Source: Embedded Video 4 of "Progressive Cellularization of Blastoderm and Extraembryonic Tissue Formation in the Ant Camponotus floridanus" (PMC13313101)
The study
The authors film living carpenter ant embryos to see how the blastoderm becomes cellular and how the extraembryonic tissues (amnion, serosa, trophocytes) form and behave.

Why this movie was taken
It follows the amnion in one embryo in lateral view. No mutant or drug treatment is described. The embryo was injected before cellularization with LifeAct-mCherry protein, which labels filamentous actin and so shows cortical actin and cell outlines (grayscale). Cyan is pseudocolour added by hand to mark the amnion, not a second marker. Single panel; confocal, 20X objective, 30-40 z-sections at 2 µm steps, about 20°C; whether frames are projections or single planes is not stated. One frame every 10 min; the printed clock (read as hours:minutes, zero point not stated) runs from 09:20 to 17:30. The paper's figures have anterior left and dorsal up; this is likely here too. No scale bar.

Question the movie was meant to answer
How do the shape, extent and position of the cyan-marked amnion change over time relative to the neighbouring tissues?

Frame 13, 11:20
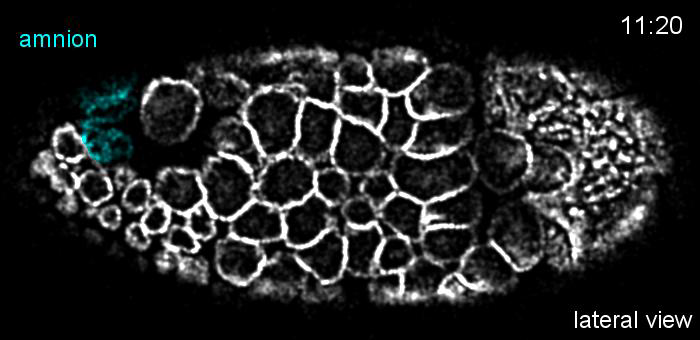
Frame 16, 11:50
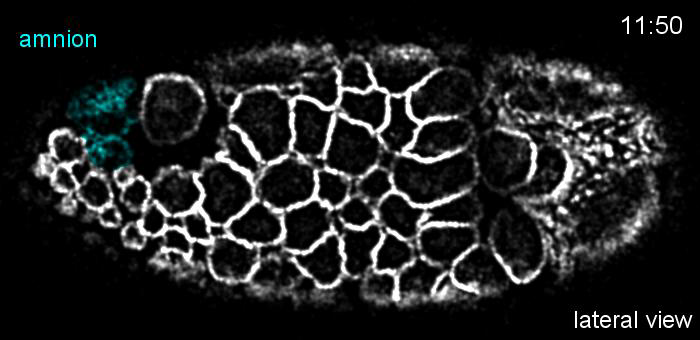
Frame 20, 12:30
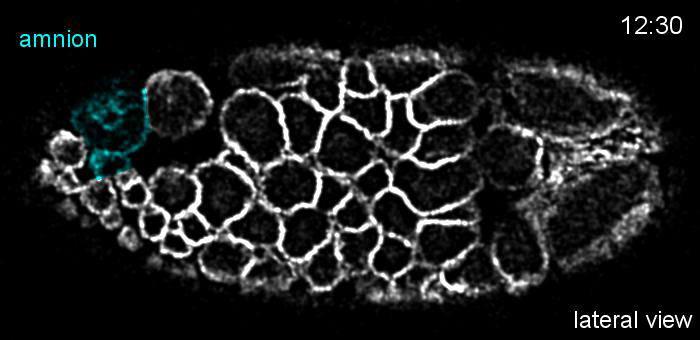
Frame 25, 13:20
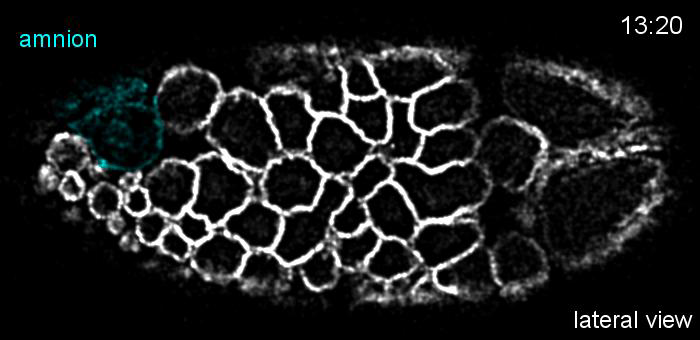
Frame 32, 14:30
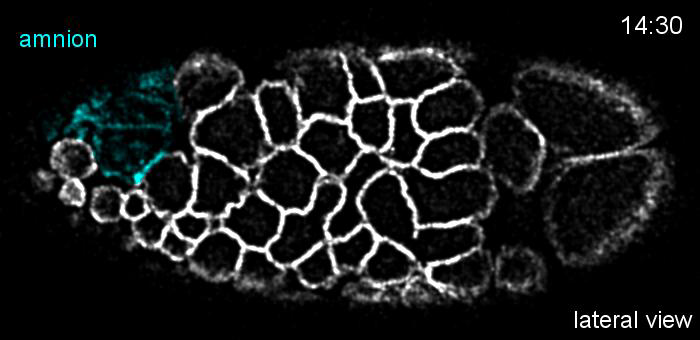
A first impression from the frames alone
A small cell's profile appears to join its larger neighbour, leaving one comma-shaped compartment. Seen: at 12:00-12:20 the small cell drawn into the sheet and the larger cell ventral to it appear as two profiles. At 12:50 I can no longer find a clear border between them. The larger cell then has an arm running dorsally beside the central cell, in the small cell's former place, and this comma shape lasts to 17:30. The notes say small cells deep in the sheet simply became angular, which does not explain this one. Inference: the small cell may have fused with its neighbour, an incompletely separated pair may have reopened, or the small cell may have left this depth while the neighbour filled the space. Known: fusion and incomplete cytokinesis can both produce large or polyploid insect cells. A nearby corner gap in this movie was intact at the surface, so a depth effect is a serious alternative.

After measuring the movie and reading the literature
Nutritive cells in ant embryo appear to fuse
In one living ant embryo, three pairs of neighbouring trophocytes (large nutritive cells outside the embryo proper) each lost the actin-marked wall between them and became one compartment of the same total area, which looks like cell fusion but was not tested with a membrane or nuclear label.

First the limits: no membrane or nuclear marker, no mixing test, no raw z-slices and no uninjected embryo are available, so fusion is inferred.

The cells are trophocytes, large nutritive cells in the middle of the carpenter ant egg. The first reader saw a small one seem to join its ventral neighbour. The pixels bear this out. The shared wall is present at 12:20 and gone at 12:30. Its barrier height falls from 0.29 or more to 0.06 or less and stays there in 21 of 21 later frames measured, while 0 of 6 neighbouring walls are lost. The joined outline has 0.99 of the two cells' summed area.

It is not alone. Two more pairs in the same patch lose their wall at about 13:20-13:30 and 14:00-14:10, with area ratios 1.04 and 1.01. An unseeded search found all three among eight candidates; the other five were not checked. In the third pair the wall breaks at one end and its stub shortens to the opposite corner over about an hour, as expected of an opening wall and not of a cell leaving the layer.

The main rival was depth. Supporting File 3, panel b, is the same embryo in a surface or projection-like rendering (r = 0.88 for the best-matched frame). Three of three walls vanish there too, with timing agreement good to a few frames. A depth effect is therefore unlikely, though the rendering method is not documented. Two readings run against a clean story: the second pair's wall was weak beforehand, and its barrier briefly rose to 0.16 after loss in that rendering.

Replication is thin. In the ventral movie one of 17 candidates viewed is convincing (frames 79-85, ratio 0.99, retracting stub); in the dorsal view none of 10 is. The detector missed two of three known events in the lateral projection, so these counts are not rates.

Seen: loss of the actin-marked wall and one joint outline in three pairs. Untested: whether membrane went, whether contents mix, the cause. Reopening of cells still joined basally is the strongest rival, although the two small cells checked were complete rings at this depth earlier. Injection or light damage could also provoke fusion.

The paper reports fusion only for germline-capsule cells, describes trophocytes as sliding and flexible, and shows the merged shapes without comment in Figure 2d. Searches found cytoplasm sharing in fly gut tissue (abstract) but no trophocyte fusion. The 2025 ant developmental table was not available. Membrane dye, nuclear label and a photoactivated tracer would settle it.

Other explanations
1) Depth effect, or the small cell leaving the plane: against, the border also goes in the projection-like rendering within about a frame, area is conserved and walls do not close in. A narrow cell beside E (frames 13-24) instead closes to a wedge, the look of departure. For: the paper's passages read do not say the rendering is a maximum projection. About 0.08.
2) Reopening of incompletely separated cells (sister bridge, or cells open to the yolk basally): for, they cellularized hours earlier and B's wall was weak; against, earlier complete rings, at one depth only. About 0.2.
3) Actin leaves an intact membrane: for, LifeAct is the only label; against, stub retraction (C only) and smoothing of the joint outline. About 0.1.
4) Fusion provoked by injection or light: fits the pixels; every embryo filmed was injected. Not testable here; it changes the meaning, not the event, so it is not given a share.
5) Drift, splice or bleaching: excluded by a check and the control borders.

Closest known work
PMC13313101 (opened, the only paper opened): same embryos; reports fusion of germline-capsule cells. What is left as new is the same kind of event in three trophocyte pairs. PMC7655102 (abstract only): Drosophila rectal papillae come to share cytoplasm in development without membrane breaching, dependent on gap junctions; same outcome class, different tissue, and no whole wall is said to vanish. PMC7645651, PMC6231767, PMC11274815, PMC4786423 (abstracts only): beetle and scuttle fly extraembryonic tissue; spreading, rearrangement, coupling; no cell fusion in the abstracts. The ant developmental table (Chen et al. 2025, Qeios) did not appear in searches and was not read; it may mention multinucleate trophocytes.

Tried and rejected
Template matching first failed at wrong scales. The r = 0.88 match is for main frame 40 at scale 0.5; other frames, tried only at scales 0.54-0.58, gave 0.44-0.51 with best offsets of 33-35 frames rather than 31, so timing agreement is good to a few frames only. The automatic merge search in the projection-like movie recovered A but missed B and C and gave many false hits in ventral (26, then 16) and dorsal (55) views; it cannot give rates or show absence. Most viewed candidates were dome edges, noise or shrinking cells.

